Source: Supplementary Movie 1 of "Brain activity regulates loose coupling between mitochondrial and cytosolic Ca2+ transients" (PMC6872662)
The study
The authors use two-photon microscopy through a glass cranial window in awake, head-fixed mice to record calcium in the mitochondria and cytosol of the same excitatory neurons, at rest and during treadmill running or visual stimulation.

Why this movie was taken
It is an example of the two-colour recording in layer 1 dendrites of the primary motor cortex, about 30 µm below the pia, in wild-type mice 3–4 weeks after virus injection. Left, "mito": mito-GCaMP6f (green), calcium in the mitochondrial matrix. Middle, "cyto": jRGECO1a (red), calcium in the cytosol. Right, "merge": both channels. Each indicator is brighter when calcium rises. Any white arrow was added by the authors. Scale bar 10 µm. The methods give 2 frames per second for layer 1, but no clock is visible in the frames supplied and this movie's playback timing is not stated. Whether the mouse rests or runs here is also not stated.

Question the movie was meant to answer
Does mitochondrial or cytosolic calcium change in these dendrites, where and when, and how do the two signals relate?

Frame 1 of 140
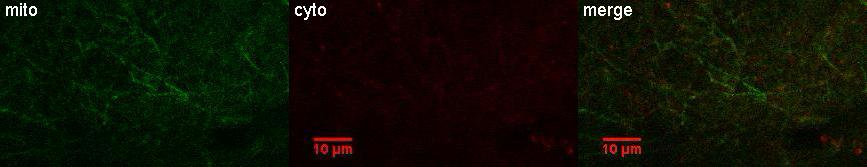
These are thin dendrites in layer 1 of motor cortex, probably apical tufts of excitatory neurons whose cell bodies lie deeper, and they hold long mitochondria along their shafts. In such dendrites, synaptic input and regenerative spikes open NMDA receptors and voltage-gated channels, and cytosolic calcium rises within milliseconds, then is pumped out over hundreds of milliseconds. Mitochondria can take some of it up through the calcium uniporter, driven by their membrane potential. Matrix calcium stimulates dehydrogenases and so can match ATP supply to activity, and it usually leaves more slowly through exchangers. Recording both compartments together tests whether each cytosolic rise is passed to the mitochondria, or only some are, and how long the matrix holds it.

At this moment the dendrites look quiet. Cytosolic jRGECO1a is so dim that hardly any branch can be traced, as expected of an indicator that is faint at resting calcium. Mito-GCaMP6f already outlines slender, broken lines, mitochondria strung along several branches. That steady glow may reflect dense expression plus resting matrix calcium, so one frame cannot show that the matrix is loaded. The few bright cytosolic-channel clumps near a dark gap, possibly a vessel, may be indicator aggregates or autofluorescence rather than active dendrites.

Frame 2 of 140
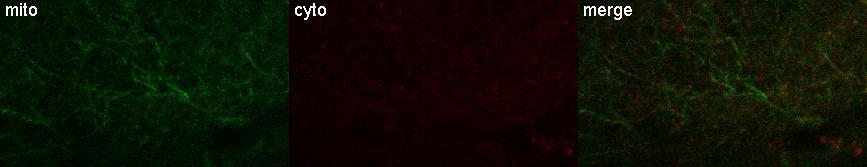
The dendrites stay quiet: neither compartment shows a calcium rise that stands out from frame-to-frame noise. No branch lights up along its length in jRGECO1a, so there is no sign of a dendritic spike spreading through these tufts, although small or spine-confined calcium entry could be lost in such a dim signal.

Mito-GCaMP6f still marks the same slender mitochondria. A few short stretches, including one beside the dark gap, look slightly clearer, but a small shift in focus as the awake brain moves could do this, and one frame cannot establish uptake into the matrix. With no visible cytosolic load to draw on, the uniporter is probably passing little calcium, and the mitochondrial glow is best treated as baseline. The cytosolic-channel clumps by the gap persist, which fits aggregates or autofluorescence slightly better than a brief transient, though two frames are too few to decide.

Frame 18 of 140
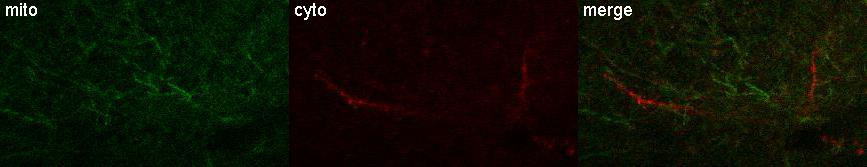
Individual dendrites have begun to fire cytosolic calcium transients, at different times. At frame 5 a forked branch near the middle of the field lights up in jRGECO1a; it is still raised at frame 6, when a thin crosswise process and an oblique one above the gap also become faintly traceable, and nearly all of this has faded by frame 7. A short crosswise process then stays weakly raised at about frames 7–10 and flickers up at frame 16, perhaps small loads or a dendrite near the edge of focus. At frame 18 two other dendrites are far brighter than any of these: a long, gently curved one and a separate one running nearly at right angles to it. Calcium fills long stretches of shaft rather than single spines, which suggests regenerative dendritic spikes or back-propagating action potentials, though clustered synaptic input could contribute. The two may belong to one neuron or to two driven together.

Mito-GCaMP6f does not clearly follow: no mitochondria brighten distinctly along these branches, and the forked branch's transient leaves no matrix rise behind. Probably these loads are too brief or small to engage the uniporter strongly, but the active branches may contain few labelled mitochondria, and uptake after the newest event could still lag. The clumps by the gap stay lit throughout, favouring aggregates or autofluorescence.

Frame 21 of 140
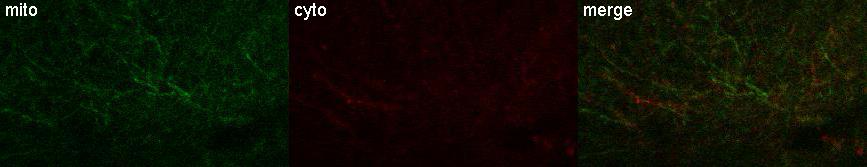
Both active dendrites are now clearing their cytosolic calcium, most likely by plasma-membrane pumps and exchangers and by SERCA uptake into the ER. The jRGECO1a signal drops at frame 19, holds or recovers slightly at frame 20, then falls again by frame 21. The crosswise dendrite is almost lost, while the curved one keeps a dim stretch around its brightest point. That pause could reflect another small spike, but the clumps by the gap also look weaker at frame 21, so slight movement in depth may exaggerate the final drop. The lingering spot may mark a larger calcium load, slower extrusion or simply a thicker, better-focused piece of shaft.

Mito-GCaMP6f still shows no sustained rise along either dendrite. With three more frames passed, delayed uptake looks less likely, supporting a cytosolic transient that did not measurably load the matrix, although sparse labelling of mitochondria there remains possible.

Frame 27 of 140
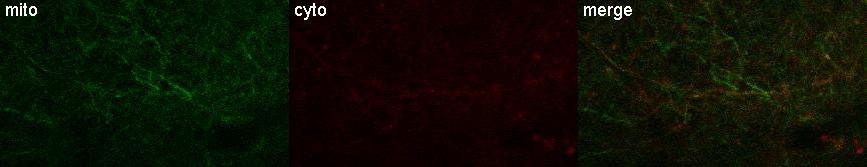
The curved dendrite finishes clearing its calcium, and a different dendrite may be starting to fire. In jRGECO1a, the lingering bright stretch weakens at frame 22 and is almost lost by frame 23, so it was probably the tail of the same transient rather than a lasting local store. The tufts then stay mostly quiet, apart from small cytosolic spots at frames 24–26 that could be spines, dendrites crossing the focal plane, or noise.

At frame 27, a long, thin process running beside the earlier one and on across the middle of the field becomes faintly traceable. Calcium over such a length suggests a spreading spike, but it is dim and seen in one frame, so slight movement in depth remains possible.

Mito-GCaMP6f keeps marking the same mitochondria, with only flicker between frames. The matrix shows no delayed rise along the curved dendrite after its cytosol has cleared, strengthening the case that this transient did not measurably load its mitochondria.

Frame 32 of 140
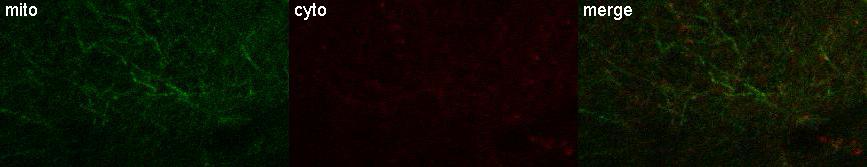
The long process that became traceable at frame 27 quickly returns to rest, so if it did fire, this was a small, brief calcium load. Its jRGECO1a signal is already weaker at frame 28, leaves only faint stretches at frame 29 and cannot be followed reliably from frame 30 on. The mitochondria and the clumps by the gap stay visible while it fades, so calcium clearance explains the loss somewhat better than the dendrite moving out of focus. The rise still barely exceeded noise, and I would call it a probable weak transient, perhaps from one or a few spikes.

The tufts are then quiet through frame 32, with no branch lighting up along its length. Mito-GCaMP6f only flickers on the same mitochondria, including those near this process, and shows no rise that builds or persists. A load this small would probably engage the uniporter little, so it tests coupling less strictly than the brighter transient at frame 18.

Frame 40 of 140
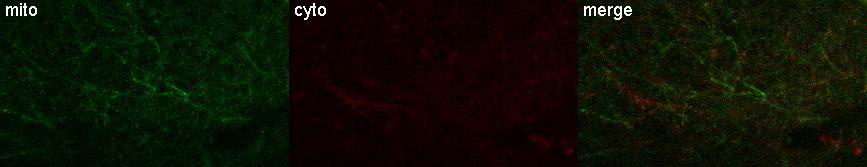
A second dendrite has fired by the end of this interval, after a weaker event elsewhere. At frame 36 a short process running crosswise to the others becomes faintly traceable in jRGECO1a as a broken line. It is still partly visible at frame 37 and mostly lost by frame 39; a process in the same place was weakly raised earlier, at about frames 7–10 and 16, so it probably carries small, repeated calcium loads. A long, gently curved dendrite appears faintly at frame 38, dips at frame 39 and is clearly brighter at frame 40, perhaps a small load followed by a larger one. It lies in the same place as the curved dendrite active at frame 18, so that dendrite has probably recovered and fired again. The clumps by the gap do not brighten with it, so calcium entry explains the rise better than a shift in focus. The spread along the shaft again favours a regenerative or back-propagating spike, strongest in one stretch.

Mito-GCaMP6f shows no matching rise along either process. For the curved dendrite this is only the onset, so matrix uptake could still follow.

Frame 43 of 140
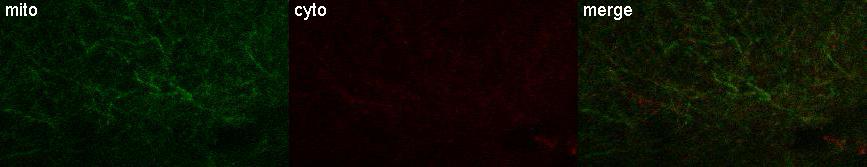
The curved dendrite reaches its cytosolic calcium peak at frame 41 and then clears it. jRGECO1a is strongest around the same bend, weaker at frame 42 and only a dim remnant at frame 43. At the peak, a crosswise dendrite above the dark gap also lights up, then fades to a trace at frame 42 and is lost by frame 43. A fainter process beside the curved one is also traceable at frame 41. The long curved and crosswise pair resembles the one active at frame 18. If they are the same, firing together twice makes a shared parent neuron or common input more likely than chance. Slightly better focus at frame 41 may exaggerate the peak, since the clumps also look clearer, but it would not easily explain the build-up since frame 39.

Mito-GCaMP6f shows no rise along these branches during the peak or early decay. Again the cytosolic load has probably not engaged the uniporter measurably, though slower uptake could still follow and labelled mitochondria look sparse along the brightest stretch.

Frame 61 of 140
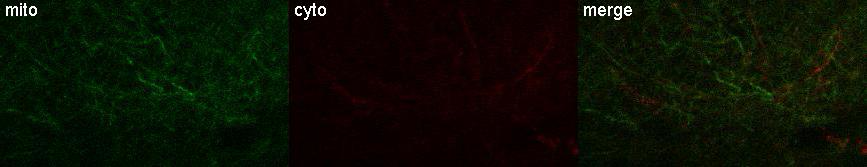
Two separate sets of dendrites now fire, sometimes within a frame of each other. By frame 46 the curved dendrite has cleared its calcium. An oblique process above the dark gap and a thin crosswise one then light up together in jRGECO1a, weakly at frames 49 and 52, strongly at frame 57 and again at frame 61, each time almost gone one frame later. Their repeated co-firing suggests one parent neuron or shared input; in layer 5 apical tufts, sibling branches are usually active together (PMC6974354). At frame 57 faint branches below the curved dendrite join in. A short, isolated segment also brightens alone at frame 54.

The curved dendrite fires on its own schedule, peaking at frame 60 and already fading at frame 61. The crosswise partner it had at frames 18 and 41 shows at most a weak signal here, so the bright process above the gap at frame 61 is a different, oblique one. The clumps by the gap do not brighten, so calcium entry explains these rises better than a focus shift.

Mito-GCaMP6f keeps its baseline pattern along all these branches. The matrix shows no delayed rise after the frame 41 transient, so that load probably did not engage the uniporter measurably. For the newest event, uptake could still follow.

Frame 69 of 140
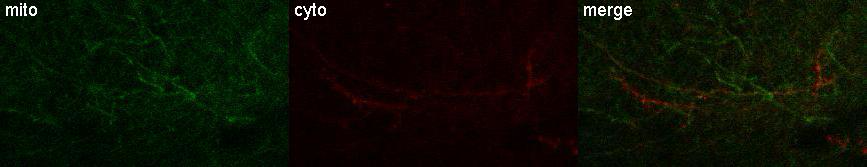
A long dendrite fires alone, then a broader set of dendrites fires together. By frame 62 only traces of the frame 61 calcium remain. At frame 63 jRGECO1a fills a long, continuous shaft across the whole field together with branches below it, and is nearly lost again at frame 64. The curved dendrite stays dark, so the long dendrite with its lower branches is probably a separate arbor. It seems to be the process that was barely traceable at frame 27. So widespread a rise within one frame suggests a regenerative or back-propagating spike.

The tufts then rest through frame 68, apart from faint traces of the thin process. At frame 69 the curved dendrite and its crosswise partner above the dark gap light up together, as at frames 18 and 41, which strengthens the case for a shared parent neuron or common input. The long dendrite beside them brightens too, most along its half toward the gap. The clumps do not brighten, so this is calcium entry rather than a focus shift.

Mito-GCaMP6f along the long dendrite does not rise in the five frames after its frame 63 transient, beyond flicker. A spike that fills the whole shaft with calcium is therefore not enough by itself to load its mitochondria visibly. For the frame 69 load, uptake could still follow.

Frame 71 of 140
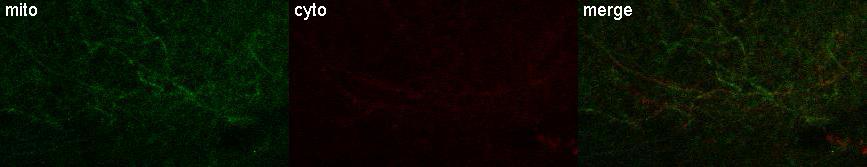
The active dendrites pass their calcium peak at different moments, then nearly all clear it together. At frame 70 the curved dendrite and its crosswise partner above the dark gap are already fading in jRGECO1a. The long dendrite beside them instead reaches its peak as a nearly continuous line, and the branches below it light up. The same branches lit with the long dendrite at frame 63, when the curved pair was silent, and the curved pair fired without it at frames 18 and 41. These are therefore probably two arbors spiking slightly out of step, perhaps driven by a shared input, rather than one arbor filling progressively.

By frame 71 only faint traces remain, with roughly nine-tenths of the long dendrite's rise gone in a single frame, which points to rapid extrusion by pumps and exchangers. Mito-GCaMP6f shows no rise beyond flicker, even along the long dendrite, although this load was somewhat larger than the one at frame 63. It has not yet visibly filled the matrix, though so few frames after onset do not exclude slower uptake.

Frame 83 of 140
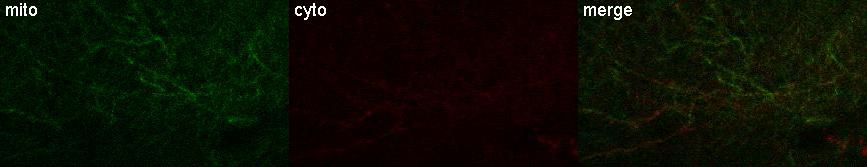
Three sets of dendrites fire in turn, each with a small, quickly cleared load. The curved dendrite and its crosswise partner above the dark gap refire at frame 72 and again at frame 75, so after the frame 69 event they fire roughly every three frames; jRGECO1a there is back near rest by frame 77. The long dendrite becomes faintly traceable at frame 76, mainly along its middle and in a descending branch. At frame 80 the oblique process above the gap and the thin crosswise one light up together, as at frames 57 and 61, against a diffuse lift across the field that lasts through frame 81 and may be neuropil activity. By frame 83 the branches below the long dendrite, including one running obliquely, become traceable while the long shaft itself is barely raised. They lit with it at frames 63 and 70, so this could be the onset of another event in that arbor or a locally driven one.

Mito-GCaMP6f along the long dendrite stays level through all of this, so neither the frame 63 load nor the larger one at frame 70 filled its matrix measurably, even after more than ten frames. Repeated firing of the curved pair leaves no matrix rise either. Loads of this size and spacing probably pass the uniporter by, or are exported before they build up.

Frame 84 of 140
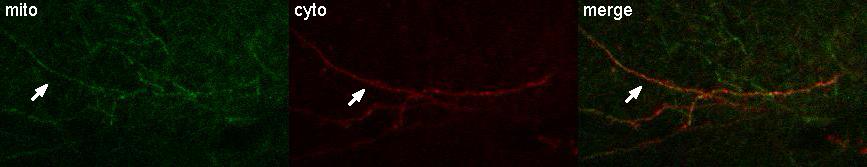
The long dendrite now fires the strongest, most extensive cytosolic transient so far, and for the first time its mitochondria take up calcium with it. Within one frame jRGECO1a fills the shaft almost continuously across the field, more than 60 µm, along with the branches below it that had begun to light at frame 83. The rise is about one and a half to two times that of frame 70 in the same dendrite, which suggests a large regenerative spike or a burst of back-propagating spikes.

Mito-GCaMP6f, barely above its surroundings along the arrowed stretch through frame 83, about doubles in contrast there and also rises along the half toward the dark gap and in a short descending branch. Mitochondria elsewhere show no matching rise, so this is local to the firing arbor; a general shift in depth would not select it. Some leakage of cytosolic signal could add to the first frame, and persistence after the cytosol clears would test that.

The same shaft fired at frames 63 and 70 without a matrix response, so the difference probably lies in the size or firing rate of this load rather than in its mitochondria. In slices of cortex, dendritic matrix uptake depends steeply on firing frequency (PMC8906805), and the uniporter's regulators give it a calcium threshold (PMC9440007).

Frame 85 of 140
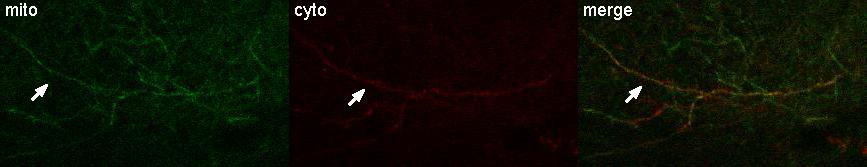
The cytosol of the long dendrite is already clearing its calcium while its mitochondria hold theirs, the first separation in time between the two compartments. jRGECO1a falls to roughly half its peak rise along the shaft and the branches below it, and a continuous line remains, so pumps and exchangers have not finished; after frame 70 nearly all of the rise had gone within one frame. This slower fall may mean that firing continued, as in a burst.

Mito-GCaMP6f stays as bright along the arrowed stretch and grows brighter still in the short descending branch, so the merged signal shifts from cytosol-dominated toward a more even mix. Leakage of cytosolic signal should have faded with jRGECO1a, so this persistence favours real uptake through the uniporter, still under way in the side branch, with calcium probably leaving the matrix more slowly through its exchangers. Slow indicator decay could contribute over a single frame. Mitochondria off this dendrite, including those near the dark gap, show no common rise from frame 84, which argues against a depth shift. The oblique branch below shows only a slight matrix rise, perhaps because it holds fewer labelled mitochondria or received a smaller load.

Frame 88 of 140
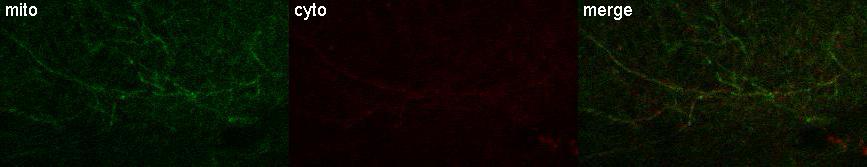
The long dendrite empties its cytosol, fires again and empties once more, while its mitochondria keep holding calcium. jRGECO1a is down to about a tenth of its frame 84 rise at frame 86, returns at frame 87 along the whole shaft and the same lower branches to roughly half that rise, then falls to a faint trace at frame 88. The same arbor was probably re-excited by a second spike or burst, weaker than at frame 84 but about as large as the uncoupled transients at frames 63 and 70.

Mito-GCaMP6f still draws the line along the stretch the arrow marked, at full strength in both cytosolic lows. Bleed-through therefore cannot explain it, and retention in the matrix, with slow efflux through the sodium–calcium exchanger, becomes the better reading. The second transient adds no visible step. Perhaps a load of this size adds little in this dendrite, as at frames 63 and 70, or the matrix signal is already near its ceiling.

The lower oblique branch keeps its slight matrix rise, about a quarter to two-fifths above its level just before frame 84, with only flicker between frames. Uptake there is real but weaker than along the main shaft.

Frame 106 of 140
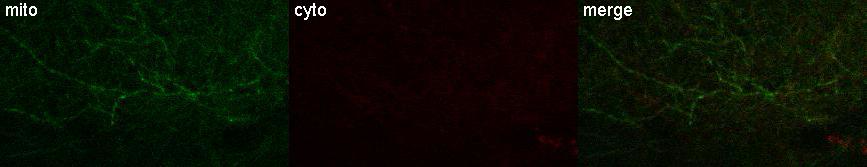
The mitochondria of the long dendrite keep holding calcium long after its cytosol has emptied. jRGECO1a is at rest along this shaft by frame 91, yet Mito-GCaMP6f still draws the arrowed line, the half toward the dark gap and the short descending branch at frame 106, with no measurable loss 22 frames after the big load. If each movie frame is one acquired frame, that is about 11 s, far too long for indicator decay alone. In slices, dendritic and somatic matrix calcium also lingers for tens of seconds after strong spike trains (PMC8906805, PMC9440007), so slow efflux is the likeliest reading.

Other cytosolic transients pass meanwhile. The long dendrite itself fires weakly at frame 93, at about a fifth of its frame 84 rise, without adding to its matrix signal. The oblique process above the gap and the thin crosswise one fire together again at frame 94, weakly at frame 97 in the thin process, and strongly at frame 102, each time nearly gone one frame later. They have now fired together repeatedly, and no matching mitochondrial rise follows, though few labelled mitochondria are visible along them. Coupling in these dendrites looks selective rather than automatic.

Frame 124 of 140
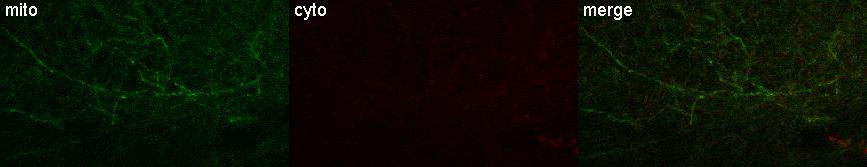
The long dendrite's mitochondria still hold calcium while its cytosol rests, now 40 frames after the large load. If each movie frame is one acquired frame, that is about 20 s, which strengthens the case for slow matrix efflux, probably through the sodium–calcium exchanger. jRGECO1a stays at rest along this arbor, so no visible new load is topping up the matrix. The one clear cytosolic event is elsewhere and lasts a single frame: at frame 110 a short segment just above the dark gap brightens with a thin line leading to it, and the mitochondrion lying there does not change afterwards.

Mito-GCaMP6f keeps drawing the same line throughout, at about twice the contrast it had before frame 84, with no fall along the arrowed stretch, toward the dark gap or in the short descending branch, which only flickers. How much of the lasting glow would disappear at full rest stays uncertain, since the signal has not yet come down, but the level before frame 84 gives a lower bound that it remains well above.

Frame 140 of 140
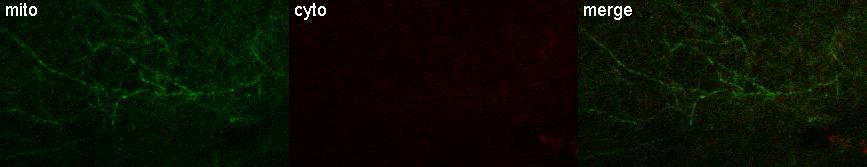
The long dendrite's mitochondria still have not visibly released their calcium at the end, while the tufts are almost quiet. In jRGECO1a a short stretch of the crosswise dendrite above the gap flickers up at frame 125, and the short crosswise process seen at frame 36 lights again at frame 130 and fades over the next frames. The long dendrite itself stays dark, so no visible cytosolic load is refilling its matrix. Mito-GCaMP6f nevertheless keeps drawing the arrowed line and the short descending branch at frame 140, 56 frames after the large load, or about 28 s if each movie frame is one acquired frame, and still at about twice the contrast it had before frame 84.

Across the movie, most cytosolic transients passed without a visible matrix response. The clearest comparison is within the long dendrite: loads about half as large, at frames 63 and 70, left its mitochondria unchanged, and only the largest was followed by a lasting rise. This suggests a threshold for uniporter uptake and very slow efflux, but it rests on one event. Because unconnected mitochondria did not brighten with it, a general focus shift is unlikely; what is missing is a return to the resting level, which would time the efflux.

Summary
Layer 1 dendrites admit calcium during synaptic input and spikes, then pumps and exchangers clear it from the cytosol. Mitochondria can take up part of the load through the uniporter and release it more slowly. Here, at least three sets of dendrites fired brief cytosolic transients, mostly fading within one to a few frames: a curved dendrite with a crosswise partner (frames 18, 41, 69, 72 and 75, with the curved one largely alone at 60), an oblique process with a thin crosswise one (mainly 57, 61, 80, 94 and 102), and a long dendrite with lower branches (63 and 70, weakly at 27, 76 and 93). None left a lasting matrix rise. At frame 84 the long dendrite and its lower branches fired the largest transient, and mito-GCaMP6f contrast along its shaft about doubled in that frame. The cytosol fell to about half its peak rise at frame 85, was nearly empty at 86, rose again at 87 and rested by 91. The mitochondria remained bright at frame 140, 56 frames after the large load, or about 28 s if each movie frame is one acquired frame. Lasting matrix calcium with slow efflux is the likeliest reading, but no return to baseline was seen.

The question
Largely answered for one dendrite. Both compartments changed, but coupling was selective. The long dendrite is its own control: cytosolic rises about half as large at frames 63 and 70 left its mitochondria unchanged, frame 84 raised both signals, and frame 140 shows matrix signal without cytosolic signal. Mitochondria elsewhere showed no matching step, so a general depth shift is unlikely, and persistence excludes bleed-through. In the authors' movie of deeper cell bodies, one neuron's matrix signal also steps up with a cytosolic transient and stays up after the cytosol clears. Slice work reports steep dependence of uptake on firing frequency and slow decay after strong trains (PMC8906805, PMC9440007). One coupled event cannot establish a threshold, and without behavioural labels the movie cannot link coupling to rest or running.

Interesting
First, mitochondria along more than 60 µm of shaft and a side branch brightened together, while a lower oblique branch of the same arbor, also filled with cytosolic calcium, rose only by about a fifth. Uptake may be recruited across an arbor by a widespread spike, yet scaled by branch. I am confident of the extent, less of the cause. Faster imaging, with uniporter knockdown or local dendritic-spike block, could test it.

Second, the frame 87 transient, about the size of the uncoupled ones at 63 and 70, added no visible matrix step. Either loads of this size do not engage the uniporter here, or mito-GCaMP6f was near saturation. Confidence is low. Paired stimuli of graded size, read with a lower-affinity matrix indicator, could separate these.

Third, mitochondria near the middle of the field are bright from frame 1, without clear cytosolic transients that match them. They may retain calcium from earlier events, or simply express more indicator. Confidence is low. Longer recordings with a calcium-insensitive matrix marker, and blocking the mitochondrial sodium–calcium exchanger, could distinguish retention from expression.

